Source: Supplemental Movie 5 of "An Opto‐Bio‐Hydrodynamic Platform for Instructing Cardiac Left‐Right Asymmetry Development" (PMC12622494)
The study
The authors direct a programmable 1064 nm laser (scanning optical tweezers) into the left-right organizer (Kupffer's vesicle) of living zebrafish embryos. They either trap cilia directly or irradiate the cells that carry them (called hair cells in the paper), and examine ciliary rotation, fluid flow and later heart position.

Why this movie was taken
It belongs to the indirect-irradiation experiments, in which the beam is aimed at a hair cell rather than at the cilium, and is cited where laser power is varied for cilia that initially rotate clockwise. Single-panel, greyscale transmitted-light view of an agarose-embedded embryo, 60x water objective; no fluorescent marker is visible. The black arrow marks the cilium. Printed text gives laser state ("Laser off" / "Laser on") and power (0 mW in the first frame, 120 mW in the last). "Speed: X2" is printed; there is no clock or scale bar. Exact stage and strain are not stated for this movie; cilia in this organ average about 6.5 µm long.

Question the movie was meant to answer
Does the rotation of the marked cilium depend on the laser power applied to the hair cell, and if so how?

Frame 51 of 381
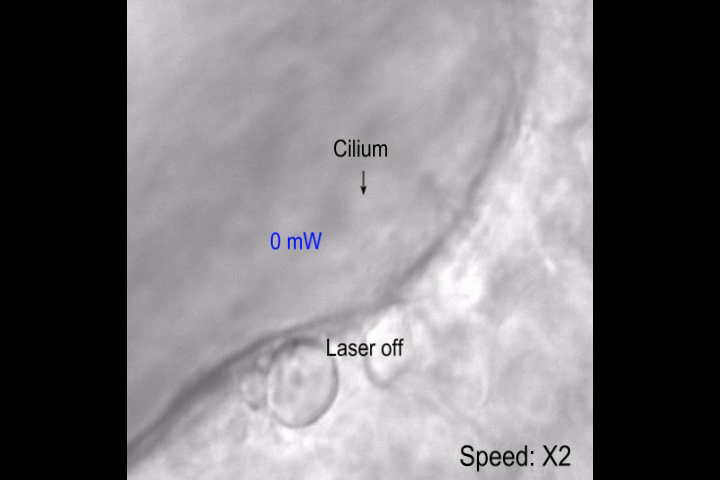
Kupffer's vesicle is the zebrafish embryo's left-right organizer: a fluid-filled sac lined by epithelial cells, most of which extend a single motile cilium into the lumen. Here the smooth, featureless area is most likely that lumen, and the dark curved edge its epithelial lining against granular embryonic tissue. Rounded bodies with sharp rims sit just beneath the lining; without a marker I can't say whether they are cells, vacuoles or droplets.

From other work, axonemal dyneins slide neighbouring microtubule doublets using ATP, making each cilium rotate, at about 33–40 turns per second in this organ (PMC5608511). Together the tilted, rotating cilia drive a directional flow that leads to left-sided Nodal signalling and, later, heart placement.

The experiment heats or otherwise perturbs the hair cell, not the cilium, so any response must reach the axoneme through the cell or its immediate surroundings. Local warming changing dynein activity, or a calcium signal, are guesses at the route.

For now the cell is unperturbed: the laser is off at 0 mW, and the lining is smooth and continuous. The cilium is only a faint, short dark stroke in the lumen between the arrow and the lining, and neither its base nor the cell that carries it is marked. A single frame cannot show its rotation. The clockwise start comes from the study, so this is the baseline for comparison.

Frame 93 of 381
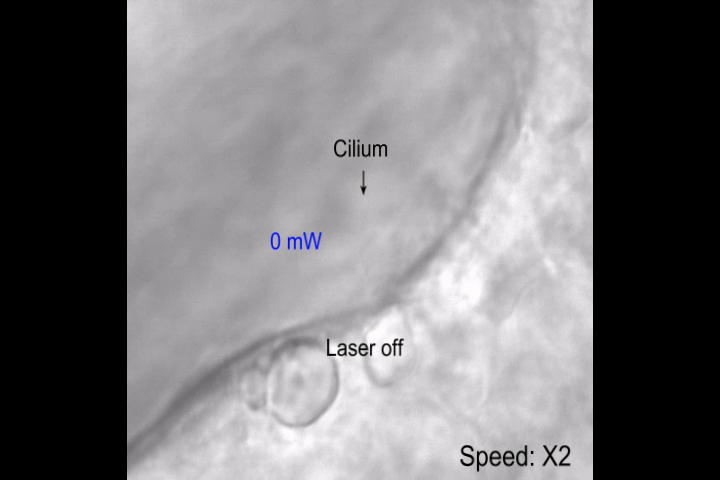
The marked cilium is rotating steadily with the laser off at 0 mW. Between the arrow and the lining, it alternates between a compact dark spot, probably when it points along the light path, and a faint curved line, probably when it lies across it. Successive frames carry it around an ellipse, clockwise as seen in the image. It makes about eight turns in these 42 frames, or 0.19 turn per frame.

This regular cycle shows that the axoneme's dyneins are active before any irradiation, and it gives the baseline rate. The number is an apparent rate. Cilia in this organ usually turn tens of times per second, so whole extra turns could be hidden between frames, which would make the true rate higher and could even invert the apparent direction.

The epithelial lining keeps its curve, and the large rounded body beneath it keeps its outline and inner granules. The paler body beside it shifts its edge very slightly, which could be slow tissue movement or a small focus drift. An abrupt change in the cilium after the laser comes on would therefore be hard to blame on the tissue deforming.

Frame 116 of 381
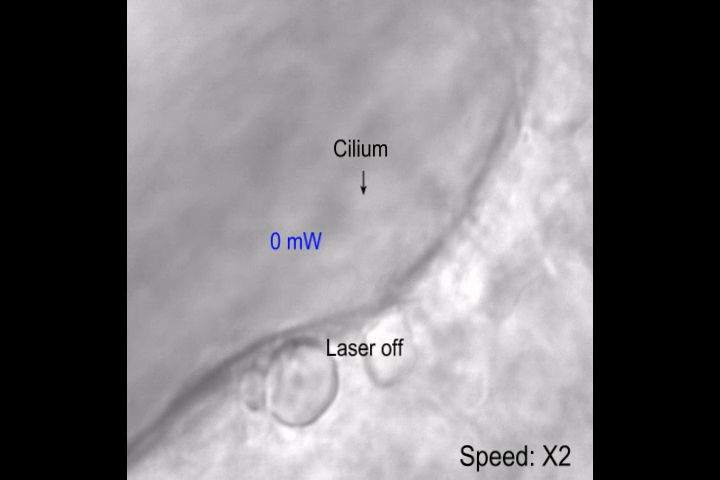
The marked cilium keeps turning clockwise in the image while the laser stays off at 0 mW. It completes about four more turns in 23 frames, 0.18 turn per frame, slightly slower than before if it changes at all. Left alone, its dynein-driven rotation therefore does not speed up with time under the imaging light, and any later acceleration would stand out against this baseline.

The epithelial lining holds its curve, and the large rounded body beneath it keeps its outline and inner granules. The paler body next to it continues its small change, its lower edge becoming slightly more tapered. Slow tissue movement or a slight focus change could explain this. Either way it happens without the laser, so a similar drift later should not be taken as the cell's response to irradiation.

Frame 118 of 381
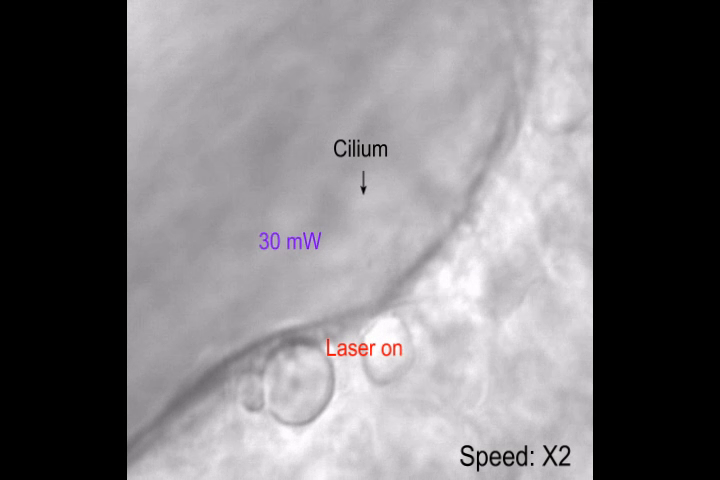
The hair cell has now entered its first irradiated state, with the label reading laser on at 30 mW, but no response can yet be assigned to it. The rounded bodies shift slightly, the paler one regains a rounder lower end, and the lining sharpens. All of this appears in one step just after the label changes, and tissue far from the marked cilium changes too. A beam focused on one cell would hardly reshape the whole field at once, so a refocus, a stage shift or a cut between recordings is likelier. The paler body's return to roundness also favours focus over growth for its earlier tapering.

In other trapping work, 1064 nm light warms its focus by roughly 1 °C per 100 mW, and by up to 4 °C in some conditions (PMC5700206), so heating at 30 mW is probably about a degree or less. Gentle warming could alter dynein's ATP turnover without visibly damaging the cell, and the lining indeed stays continuous. Two frames cover less than one turn of the cilium, too little to give a new rate.

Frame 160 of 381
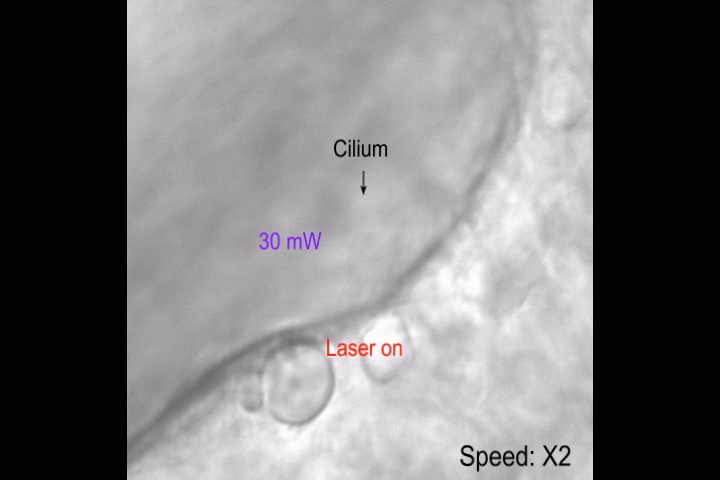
The marked cilium turns faster at 30 mW. It makes about ten and a half turns in 42 frames, averaging 0.25 turn per frame against 0.19 with the laser off, and still runs clockwise in the image around an ellipse of about the same size. The rate is less even than before, wandering between about 0.22 and 0.30. The speck that comes and goes in the lumen near the lining is the cilium itself, darkest on one side of each turn.

A faster turn with an unchanged sweep suggests that dyneins cycle more quickly, rather than that the axoneme bends less. Simulated trap heating reaches most of its plateau within about a millisecond (PMC5700206), so warming should act at once. It may have company, for example calcium in the cell. Extra turns hidden between frames remain possible, in which case the proportional gain would be smaller.

The lining stays continuous and keeps its curve, with no blebbing or swelling. The paler body slowly tapers again at its lower end, much as it did with the laser off, which fits tissue movement or focus drift.

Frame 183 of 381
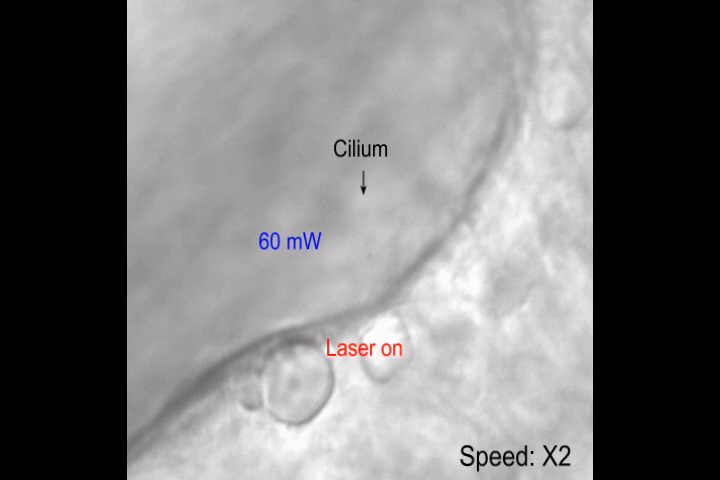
The marked cilium holds its raised rate to the end of the 30 mW stretch. It makes a little over five turns in 23 frames, about 0.23 turn per frame, clockwise in the image, still faster than the 0.18–0.19 seen with the laser off. The gain neither builds nor fades clearly, so it looks sustained rather than a brief start-up reaction.

The label has just changed to 60 mW, but the tissue shows no step. At the first power change the image step came one frame after the label, so this frame may still show 30 mW and cannot test the new power.

Warming scales roughly with power. By the trap-heating range of about 1–4 °C per 100 mW, 30 mW would add about a degree or less. Many enzymes roughly double their rate over 10 °C, so that should speed dynein by less than about a tenth. The apparent gain of about a quarter is larger, which points to another route such as calcium, to stronger local heating, or to turns hidden between frames. The lining stays continuous, and the rounded bodies keep their outlines apart from slight softening in the smallest.

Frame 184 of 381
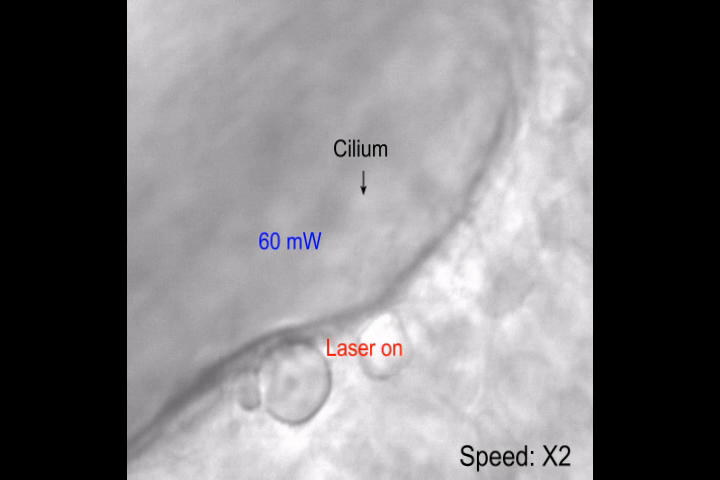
The organ's whole lining and the tissue beneath it change together within a single frame, so this is probably not the hair cell responding to 60 mW. The large rounded body shifts slightly, its small neighbour becomes sharply outlined, the paler body looks narrower and shorter, and granular texture far from the marked cilium is rearranged. Cells swelling, shrinking or contracting would normally change over several frames and spread from the irradiated spot. A cut to a separate recording, or a refocus, fits better, much as at the step to 30 mW.

The 60 mW recording therefore probably begins here, one frame after its label. The lining remains continuous, with no blebbing or rupture. One frame cannot show how fast the cilium's dyneins are now turning it.

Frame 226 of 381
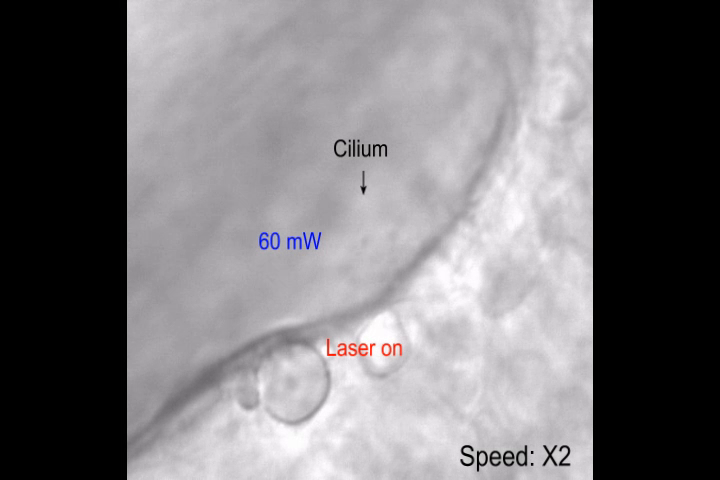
The marked cilium turns faster again at 60 mW. It makes about twelve and a half turns in 42 frames, averaging 0.30 turn per frame, clockwise in the image. It is fastest early, near 0.32, then settles to about 0.28, which overlaps the quickest moments at 30 mW. The faint dark speck near the wall is this cilium, caught on one side of its orbit.

The average is about 1.6 times the laser-off rate. An early peak that eases could mean that the cell partly adapts, as a calcium response might, but one cilium's natural unevenness could do the same.

The lining stays continuous and the large rounded body beneath it keeps its size and granules, so there is no sign of the swelling or blebbing expected if membranes were failing. In other work, chloride secretion through CFTR inflates this lumen and tight junctions keep it sealed; the unchanged curve of the wall argues against a gross leak. The paler body becomes slightly more angular toward the lining, a gradual change that resembles the drift seen with the laser off.

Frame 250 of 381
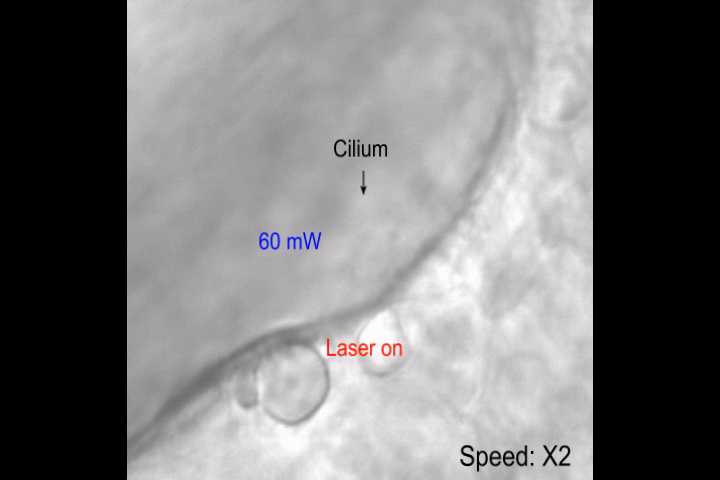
The marked cilium keeps turning at its raised rate under continued 60 mW. It makes between six and seven turns in 24 frames, about 0.27 turn per frame, clockwise in the image. That is a little below its early rate at this power but still about one and a half times the laser-off rate. Warming should have levelled off long before this, so the slight easing is more likely ordinary unevenness or adaptation in the cell than cooling.

Photochemical injury, for example from reactive oxygen species, would grow with total dose and might eventually stall the dyneins or show as blebbing, swelling or a cell rounding out of the epithelium. None of these appears: the cilium keeps rotating, the lining stays continuous, and the large rounded body keeps its size and inner granules.

The paler body narrows very slightly toward the lining, continuing the slow drift already present without the laser. Its smallest neighbour looks a little softer, more likely a slight focus change than a cell response.

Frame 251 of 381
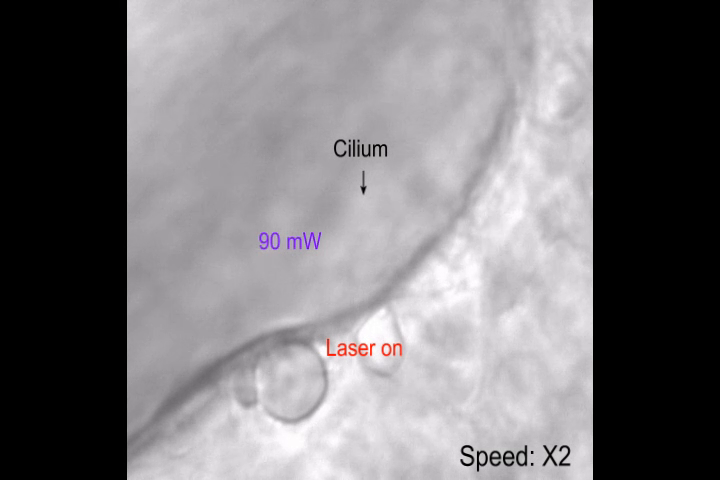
The hair cell is now labelled as receiving 90 mW, but the one-frame change in the tissue is probably not its response. The paler body becomes more angular, with a sharper tip toward the lining. The large rounded body shifts slightly while staying round, and tissue well beyond both is rearranged. As at the earlier steps, this fits a cut between recordings or a refocus better than cells contracting or swelling.

The paler body's change follows its earlier slow narrowing toward the lining, so unrecorded time may have let that drift continue. Perhaps it is a soft compartment squeezed by its neighbours, while the large body holds its shape under greater internal pressure or surface tension.

If these are separate recordings, the cell may have recovered between exposures, so its total dose is unknown. The lining remains continuous, without blebbing, but one frame can test neither tolerance of 90 mW nor the cilium's rate at it.

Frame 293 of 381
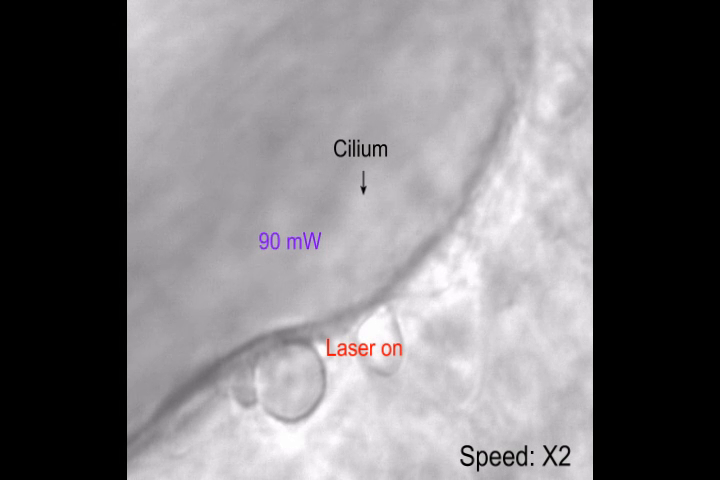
The marked cilium rotates faster still at 90 mW. It makes about fourteen turns in 42 frames, 0.34 turn per frame, clockwise in the image and about 1.8 times the laser-off rate. Its rate now stays above most of what it reached at 60 mW. Speed is thus rising step by step with power, without a stop or reversal. A graded rise suits warming of dynein or a signal scaled to dose better than an all-or-none switch.

The size of the rise is harder to explain by heat. With about 1–4 °C of warming per 100 mW (PMC5700206) and a doubling of enzyme rate per 10 °C, dynein should gain at most about a third. Stronger local absorption, calcium, or extra turns hidden between frames could close the gap.

Early in this stretch a separate small particle drifts through the lumen toward the cilium's orbit and fades, perhaps carried by local flow. The lining remains continuous, with no blebbing, swelling or rounding out of a cell. The paler body becomes more rounded again, which weakens my suggestion that it was being steadily squeezed.

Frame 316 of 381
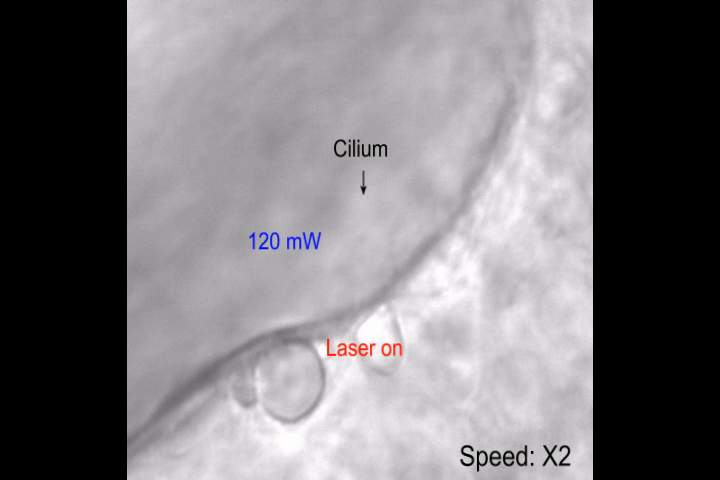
The marked cilium speeds up further before the 90 mW recording ends. It makes about nine turns in 23 frames, 0.40 turn per frame, up from 0.34 earlier at the same power. Since heating around the beam should have levelled off at once, this later gain suggests something slower, such as a building calcium or metabolic response, or simply uneven beating in one cilium.

In other work, the axoneme's built-in handedness, with dynein arms all pointing the same way around the doublets, constrains a cilium's rotation. More power might therefore alter speed more readily than direction, and the movie so far fits that: the apparent sense stays clockwise while the rate climbs.

The label has stepped to 120 mW, but the field has not jumped, so this frame probably still belongs to the 90 mW recording. The lining keeps its continuous curve and the large rounded body its granules, with no blebbing or swelling. The paler body becomes slightly more angular again, consistent with the back-and-forth drift seen since before irradiation.

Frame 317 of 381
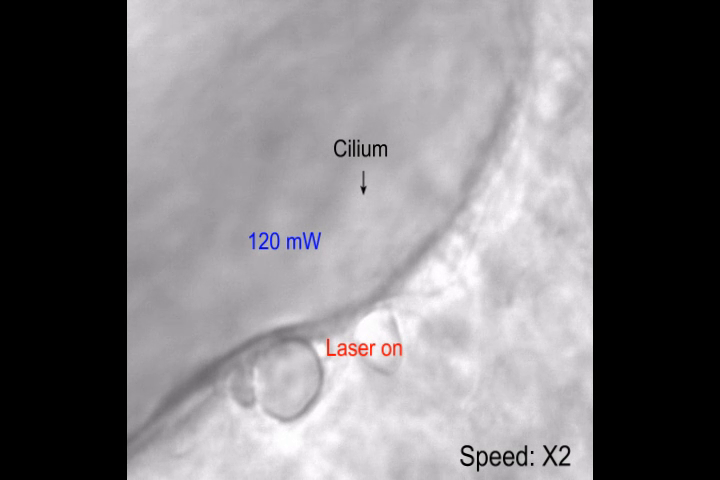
The hair cell has probably only now reached 120 mW in the footage, because the whole-field jump again follows the label, this time by two frames. The paler body broadens and rounds toward the lining, the large body shifts slightly and flattens along one side, and granular tissue beyond them is rearranged. A focused beam on one cell should not remodel all of these at once, so a cut or refocus remains likelier than swelling or contraction. The previous frame therefore probably still belonged to the 90 mW stretch.

By published trap heating, 120 mW adds about one to five degrees (PMC5700206). Zebrafish embryos are usually kept near 28 °C and heat-shocked at about 37–39 °C, so a heat-shock response seems unlikely unless the cell absorbs more strongly. The lining is still continuous without blebbing, though one frame can test neither tolerance of this power nor the cilium's rate.

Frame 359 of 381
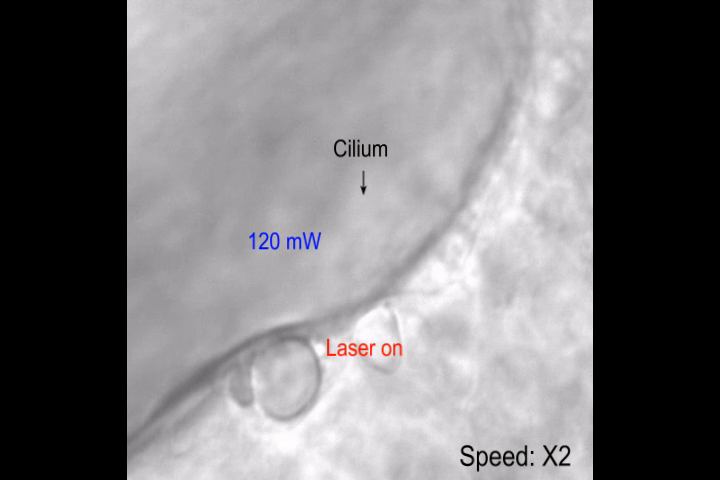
The marked cilium reaches its fastest apparent rotation at 120 mW. It now moves almost exactly half a turn between frames, about 0.49, so it appears on opposite sides of its orbit in alternate frames. Read as a continuation of the earlier steps, that is about 2.6 times the laser-off rate. At half a turn per frame, however, clockwise and anticlockwise look nearly the same, so direction can no longer be read from this stretch alone. The clockwise reading rests on continuity with the lower powers.

The cilium still sweeps an ellipse of about the original length, so its axoneme is not trading bend size for speed. The axoneme shares small molecules with its cell, and by a diffusion estimate ATP could cross a 6.5 µm cilium in roughly a tenth of a second; buffered calcium would be slower. A change in the cell body could therefore reach the dyneins well within this stretch.

The lining stays continuous and keeps its curve, and the large rounded body retains its granules, with no blebbing or swelling. The paler body narrows to a point toward the lining and the smallest becomes longer and sharper, slow changes that resemble the drift seen without the laser.

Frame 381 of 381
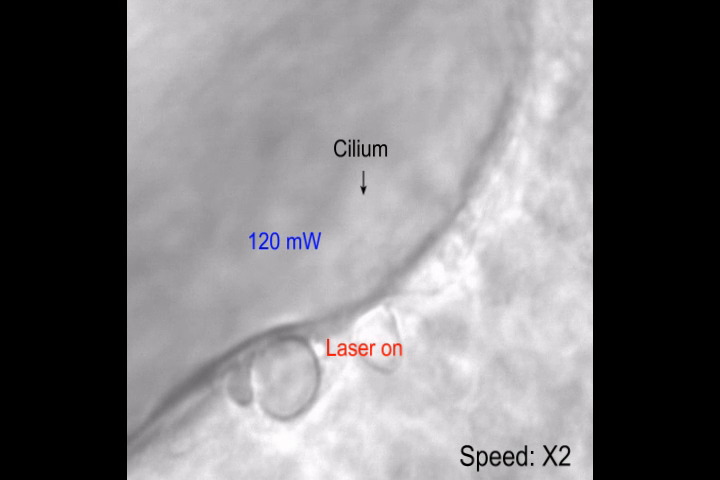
The marked cilium keeps its high rate to the end of the 120 mW stretch. It makes about ten and a half turns in 22 frames, 0.48 turn per frame if it is still clockwise, and shows no sign of stalling. Sustained irradiation is therefore driving or permitting faster dynein cycling without exhausting the cell's ATP supply over this time.

The lining stays continuous, and the large rounded body keeps its outline and granules. The paler body broadens very slightly on one flank and the edge of the smallest shifts a little, changes no larger than the drift seen before irradiation.

The movie ends with the laser still on, so it can't show recovery. A quick return to baseline after switch-off would suit warming or a brief calcium change, whereas a lasting change would suggest photochemical effects. Because power only rises through the sequence, the trend could also reflect accumulated dose, unless the cell rested between recordings. The laser-off stretch at least shows no speeding up with time alone.

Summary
Kupffer's vesicle is a fluid-filled organ whose lining cells carry motile cilia. From other work, axonemal dyneins use ATP to rotate these cilia, and the resulting directional flow helps set left-right asymmetry and heart placement. Here the laser targets a hair cell, so any effect must reach the axoneme through that cell or its surroundings, perhaps by warming, calcium or photochemistry.

The movie has no clock, so I use frame numbers. The cell is unirradiated through frame 116. Labels change to 30 mW at frame 117, 60 mW at 183, 90 mW at 251 and 120 mW at 315, remaining there to frame 381. Whole-field jumps at 118, 184, 251 and 317 probably mark cuts between recordings. The cilium sweeps an ellipse in the lumen between the arrow and the lining, and its apparent rotation quickens at each power. The lining stays continuous, without visible blebbing, swelling or rupture. The irradiated cell itself is not marked, so this is tolerance of the lining as a whole. Rounded bodies beneath it drift slowly, beginning before irradiation.

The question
Yes, apparent rotation rises with power. The cilium averages 0.19 turn per frame at 0 mW (frames 51–117), 0.24 at 30 mW (118–183), 0.29 at 60 mW (184–250), 0.36 at 90 mW (251–316) and 0.49 at 120 mW (317–381), about 2.6-fold overall. The 30 and 60 mW ranges overlap, and the rate wanders within each power. No stop is seen. Rotation is clockwise in the image up to 90 mW; at 120 mW, almost half a turn per frame, direction cannot be read. With the laser off the rate slows slightly if anything, which argues against simple drift. This is one cilium, power only rises, and no recovery is shown, so power and accumulated dose are not separated. Cilia here usually turn 33–40 times per second (PMC5608511), so extra turns may hide between frames. The true proportional gain could then be much smaller, and even the direction could be misread.

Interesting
1. The speed-up is larger than modest warming predicts. Trap heating of about 1–4 °C per 100 mW (PMC5700206), with enzyme rates doubling per 10 °C, gives at most about 1.4-fold at 120 mW, against 2.6-fold apparent (frames 51–117 and 317–381). I'm confident of the apparent rise, less so of any non-thermal cause, because hidden turns could shrink it. High-speed imaging with a local temperature probe and a calcium reporter would decide.

2. In the study's companion movie of an anticlockwise cilium, apparent rotation slows and then turns clockwise with the laser on. Rather than a true reversal, this could be one clockwise cilium speeding past a whole number of turns per frame, the wagon-wheel effect. That would unite it with the acceleration here, though I'm only moderately confident. Recording the same cilium at several hundred frames per second would test it.

3. The large rounded body shifts along the lining and ends slightly farther from the paler body (frames 51 and 381). This suggests tissues moving at different rates, perhaps during organ remodeling. I'm moderately confident of the shift, less so of its cause, because the whole field also drifts. Tracking labeled nuclei relative to the lining, with laser on and off, would separate these.

